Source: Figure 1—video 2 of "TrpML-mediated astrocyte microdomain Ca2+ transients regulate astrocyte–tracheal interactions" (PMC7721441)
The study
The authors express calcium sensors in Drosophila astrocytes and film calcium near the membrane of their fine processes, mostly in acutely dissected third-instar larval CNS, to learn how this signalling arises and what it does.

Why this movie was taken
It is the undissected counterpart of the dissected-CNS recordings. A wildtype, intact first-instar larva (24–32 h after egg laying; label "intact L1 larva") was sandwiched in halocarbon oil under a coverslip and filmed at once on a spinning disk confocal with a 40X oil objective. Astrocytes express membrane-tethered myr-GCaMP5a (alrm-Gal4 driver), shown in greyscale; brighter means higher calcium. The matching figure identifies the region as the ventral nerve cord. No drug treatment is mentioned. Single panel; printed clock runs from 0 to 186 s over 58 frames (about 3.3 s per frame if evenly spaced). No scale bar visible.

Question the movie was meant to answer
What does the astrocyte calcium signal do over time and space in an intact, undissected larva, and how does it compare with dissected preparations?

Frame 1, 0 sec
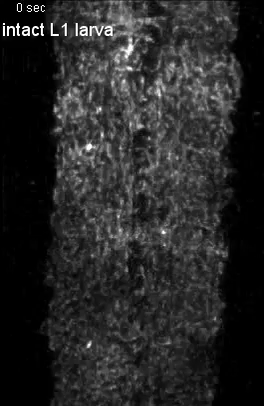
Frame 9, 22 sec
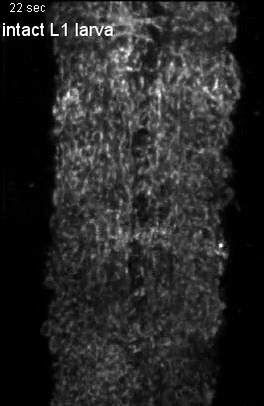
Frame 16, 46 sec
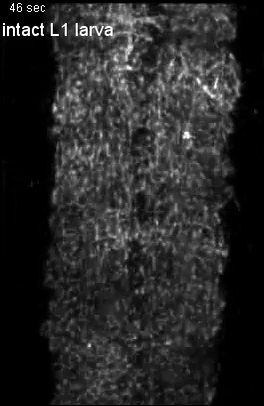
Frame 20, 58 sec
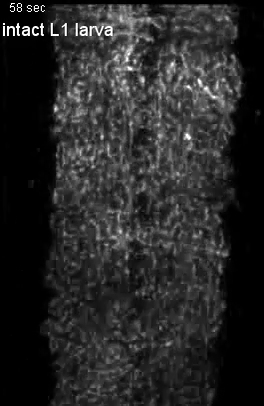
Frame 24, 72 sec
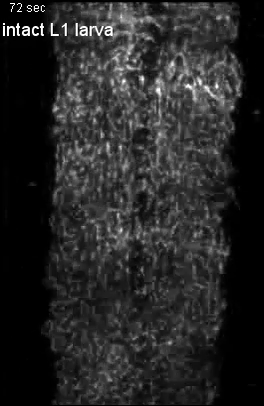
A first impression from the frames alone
A persistent hotspot: many separate active sites crowd around one unlabelled gap. Seen: the branched stem (0-8, 16, 52 s), a process across the gap (12-16, about 42, 72 s), a point on the gap's edge (48-82 s), a patch (122-160 s) and a small point (148-152, 172-186 s) all lie around the same dark gap. They take turns, so the neighbourhood is active for most of the movie though no single site is. Inference: something in or beside the gap, such as a tract, a trachea or midline cells, may supply a local trigger, or channel-rich membrane may be concentrated there.

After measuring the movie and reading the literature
Midline "hotspot" is mostly a few long-lasting sites
In one intact fly larva several calcium sites flicker near the front midline gap of the nerve cord, but in 7 of 8 counting settings there are no more than chance allows in such bright tissue, and they do not take turns more than unrelated sites would.

First, what could not be tested: nothing in this movie labels what fills the gap, and there is no second intact larva. All counts are from one animal, so any cause is conjecture.

Astrocytes in the fly larval nerve cord produce small, spontaneous calcium flashes in their fine processes. The first reader saw several flashing points around one dark midline hole near the front of the cord and proposed a local trigger or a channel-rich patch.

Four of the five listed flashes are clear: a branched stem, a process to the lower right, a point on the gap's edge and a later patch on the left. The process does not cross the gap, and the patch lies some 30 pixels away. The last small point is barely above baseline. The sample hardly moves.

The crowding does not hold up. I counted distinct active sites in eight detector settings against the number expected from membrane brightness, the first reader's own refutation test. Within 20 pixels there were 2-6 sites against 1.0-3.6 expected, with p<0.05 in 1 of 8; within 30 pixels, 0 of 8. The test is weak: it would catch a true doubling only 25-37% of the time.

Active time goes the other way. This neighbourhood had a site on in 31-47 of 58 frames, the most in the movie in 3 of 4 settings, and beats chance at that fixed spot in 4 of 4. But when sites are scattered at random with their own time courses, some spot is that busy in 19-67% of runs. Two or three long-lived or recurrent sites do the work. They do not take turns: combined active time matches independent timing. Activity is mostly early, when the region is slightly brighter and opening frames repeat.

A broader midline tendency weakened under a further test. Within 15 pixels of the midline I counted 8-18 sites against 3.8-10.2 expected, but after correcting for choosing the strip this is significant in 1 of 8 settings, and in 0 of 8 without the anterior part. In the dissected third-instar wildtype, sites are not enriched beside midline gaps, though age and dissection both differ.

The nearest paper is the source itself: it reports recurrent hotspots, asynchronous sites and tracheal association for half of transients. Its figures show no midline analysis, and neither searches nor passages of PMC5348542 gave one.

Verdict: real events of a known kind; the special anterior hotspot is best read as chance grouping in bright tissue.

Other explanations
1) Weak whole-midline bias in this intact L1 (about 12%). Its key test came out against it: corrected for choice of strip, the midline (x 140, ±15 px) is significant in 1 of 8 settings (p 0.004; the other seven p 0.12-0.49) and, without the anterior part, in 0 of 8 (p 0.07-0.68). For: 8-18 sites against 3.8-10.2 expected, uncorrected p<0.05 in 8 of 8 with the anterior part and in 5 of 8 without. Best strip is always at x 135-145. Also against: one larva, sites may share an astrocyte, absent in L3, though age and dissection both differ.
2) Trachea beside the gap triggers local events through ROS/TrpML (about 8%; can overlap with 1). For: the paper says half of transients are close to trachea. Against: no tracheal label here, no consistent gap enrichment to explain. Untested.
3) Midline glia or a neuronal tract as local trigger (under 5%). No label; transients persist in tetrodotoxin in dissected L3, against a spike-driven trigger. Untested.
4) Channel-rich membrane at the gap (under 5%). No channel label; untested.
5) Display or baseline artefact: anterior dimming, repeated opening frames, near-saturated stem and compression exaggerate early occupancy. Contributes, but occupancy survives drift correction.

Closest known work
PMC7721441 (opened; the source and nearest): same reporter and stage; reports recurrent hotspots, asynchronous sites and tracheal association; does not relate events to midline gaps in what I read. PMC5348542 (opened in passages): spontaneous myr-GCaMP6s microdomain transients in larval nerve cord astrocytes; no midline hotspot in the passages seen. PMC6726244 (search opening only, not opened): models geometry and channel organisation in spontaneous astrocyte signals. Six searches found no mapping of astrocyte events around midline gaps. Left as new: only an unconfirmed midline tendency in one larva.

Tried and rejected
Anterior-gap density: enriched in 1 of 8 settings within 20 px, 0 of 8 within 30 px. Turn-taking: no avoidance beyond independent timing, 4 of 4. Occupancy scan: looked striking (top 1% of 1344 overlapping discs), not after correcting for the busiest place. Whole-midline strip: uncorrected p<0.05 in 8 of 8, corrected in 1 of 8; my earlier uncorrected values overstated it. Repeat in L3 wildtype: absent. Trpml and peroxide movies: too few sites. Drift: about 0.5 px or less. "Process across the gap": rejected, it lies beside and below it. Cannot be run here: tracheal, glial or tract labels; more intact larvae.

